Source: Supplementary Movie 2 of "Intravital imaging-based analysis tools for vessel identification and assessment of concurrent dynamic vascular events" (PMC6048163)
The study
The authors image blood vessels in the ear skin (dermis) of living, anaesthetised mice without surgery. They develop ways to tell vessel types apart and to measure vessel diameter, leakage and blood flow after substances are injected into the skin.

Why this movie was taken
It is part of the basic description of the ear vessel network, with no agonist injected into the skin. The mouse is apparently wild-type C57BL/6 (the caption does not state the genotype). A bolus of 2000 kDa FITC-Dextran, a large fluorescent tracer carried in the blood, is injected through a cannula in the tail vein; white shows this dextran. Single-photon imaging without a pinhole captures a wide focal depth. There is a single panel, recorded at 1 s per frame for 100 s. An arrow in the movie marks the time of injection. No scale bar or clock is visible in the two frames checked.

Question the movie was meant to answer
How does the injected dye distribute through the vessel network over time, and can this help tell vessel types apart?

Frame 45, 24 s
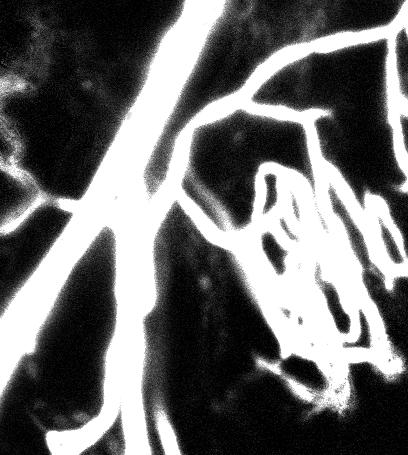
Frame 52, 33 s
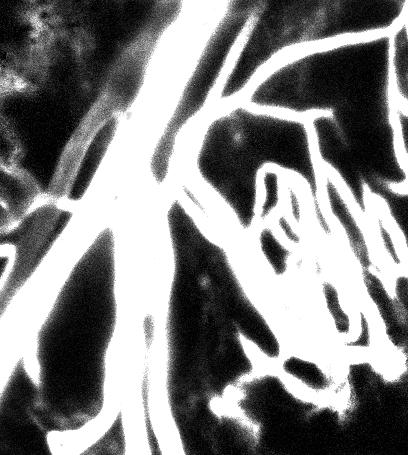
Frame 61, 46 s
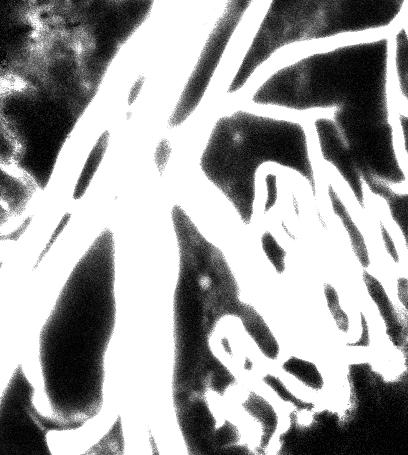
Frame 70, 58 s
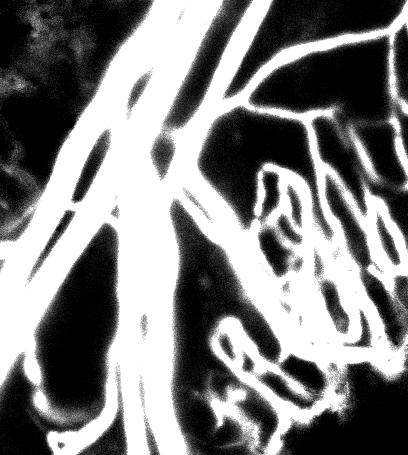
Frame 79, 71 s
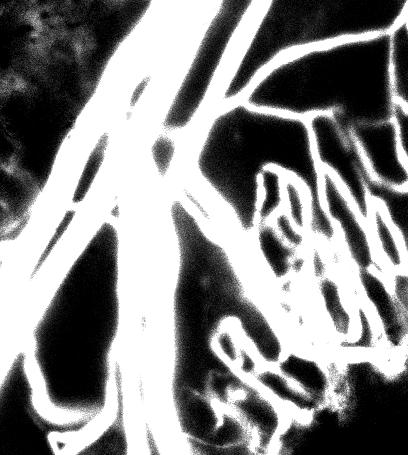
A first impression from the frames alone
A bridging vessel with a recurring fixed pinch opens abruptly and then fills along its whole length. Frames: although it lies against early-filling vessels, this bridge is almost unlabelled until about 33 to 36 s. Weak signal appears near both ends at about 22 to 28 s. The limb then fills as two swellings separated by one pinch, is continuous at 42 to 47 s, and is pinched again at the same place at 57 to 60 s. It opens at about 62 s, and the curve brightens progressively at 65 to 76 s and stays full. Knowledge: a connection between two points at similar pressure can carry almost no flow, and contractile mural cells or lodged leukocytes can block narrow vessels. Inference: this may be a low-flow anastomosis (arterio-arterial or arteriovenous) whose perfusion is gated at one site. A recurring site fits a contractile cell, valve-like narrowing or adherent cell better than passing red cells.

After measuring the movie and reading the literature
One slow-filling skin vessel opens once, not repeatedly
In one living mouse ear, a small vessel loop off an artery stayed nearly blocked at one spot for about 20 seconds and then cleared within about two seconds; the apparent extra opening and closing before that coincides with a change in brightness of the whole image.

This concerns one vessel and one event in one movie. What caused the narrowing could not be tested, because there is no label for vessel wall or blood cells, no depth stack and no repeat.

A curved vessel at the lower left fills much later than the artery it leaves. Dye enters a short stump by about frame 38 and stalls. The limb fills at frames 49-53 as two lobes separated by a narrow neck. The neck stays in one place and the tissue does not move. At frames 73-75 it widens from about 7.5 to 16 pixels. None of 64 control patches of vessel widened more than 1.28-fold, so this opening is real. Dye then advances round the curve at about 7.6 pixels per second, roughly 8 micrometres per second by my reading of the scale bar.

The first reader saw an earlier opening and a second closure. Those coincide with a dimming of the whole picture between frames 62 and 68. All seven background regions tested fall together, and control vessels appear to shrink by about a third. With brightness matched on control vessels, the neck never exceeds 0.62 of the lobe width before frame 73, then stays at 0.74 or more. This correction has limits. It is unbiased in the median but noisy near saturation, and the worst of 45 static patches shifted as much as the neck. A cycle is therefore not demonstrated, though a partial one is not ruled out.

The paper's arrival map shows teal at the artery junction turning orange and red along the limb. Together with the filling order, this indicates supply from the artery rather than the vein. The far end appears to meet another early arterial branch, so I infer a low-flow arterio-arterial bridge. Resting collaterals in brain are known to carry almost no net flow.

Wall constriction is slightly favoured over lodged cells. A simple blur model rejects a flat or spherical plug better than a rounded-end one, and the neck is no narrower at half height than the unsaturated, still-filling lobe. Spontaneous contraction was infrequent in anaesthetised ear arterioles. Complete arteriolar closure is known in hamster muscle, and fixed sphincter-like necks in brain.

The passages read in the paper and supplements do not discuss the event, and the figures viewed show only the late limb. The two other movies cannot test it. The practical lesson is modest: late dye arrival gave this one probably arterial branch venule-like colours, and a brightness change can imitate vessel closure.

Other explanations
1) Repeated gating as proposed: about 12%, raised after the control test. For: raw frames look continuous at f60-66 and pinched at f67-72; the matched ratio rises to 0.62 and falls; the matching is noisy near saturation. Against: dimming in 7 of 7 regions and equal narrowing of controls at the same frames.
2) Lodged leukocyte or red-cell plug released at f73: about 35% as the cause of the pinch. For: release within 1-2 frames; gap ~10 px (about 10 um); a plug with rounded dye ends fits the neck; the neck is no narrower than the unsaturated lobe. Against: a spherical or flat plug fits poorly; no dark body is seen moving on, although saturation could hide it.
3) Venule, or limb fed by the vein: about 8%. For: fills at about the vein's time and is painted orange-red. Against: artery-side stump is early, Fig. 2b grades teal to red away from the artery, and filling runs away from the large vessels.
4) Overlapping vessels or focus change: about 8%. For: pinhole-free projection, blurred curve. Against: no shift, and 0 of 64 control tiles change comparably at the opening.
5) Final opening is a display artefact: under 3%; brightness and control widths are flat.

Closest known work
Nearest: PMC6695737 (opened by keyword): collaterals between arterial trees have near-zero or slow to-and-fro flow at rest. Same: slow bridge between arterial branches. Differs: mouse brain, no focal obstruction, and it reports little collateral tone.
PMC6345695 (opened by keyword): hamster muscle arcading arterioles; branches oscillate by 80-100% and close completely. Same: arteriolar closing and opening. Differs: rhythmic, muscle, not dye entry into a bridge.
PMC4188025 (opened by keyword): mouse ear arterioles, oscillation in 71% conscious and 14% anaesthetised (n = 7 each). Same tissue; differs: 5-6 um changes in ~35-um vessels, no focal closure.
PMC6971292 (opened by keyword): cortical precapillary sphincters, fixed necks at branch points. Differs: brain, smaller vessels.
PMC8962364 (abstract listing only): brain capillary stalling with leukocytes.
Left as new: only one skin example of a delayed, focally obstructed branch clearing during dye entry.

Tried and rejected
Drift: sub-pixel registration found none. Detector gain: variance/mean slope barely changes (3.1 to 2.9), so a simple digital gain change is not supported; less light and/or a lower black level fits better, but the cause of the dimming is unknown. Kymograph of the curve at f39-53: no clear moving bands, so flow before opening is unmeasured. Fixed-threshold widths gave the misleading re-closure. Matched thresholds were then checked on static vessels and found unbiased in the median but noisy near saturation. The axis-bright neck, which I first took as favouring constriction, also occurs with a rounded-end plug in the blur model, so that argument was weakened. Literature searches for skin collaterals and focal skin closure gave no direct match.

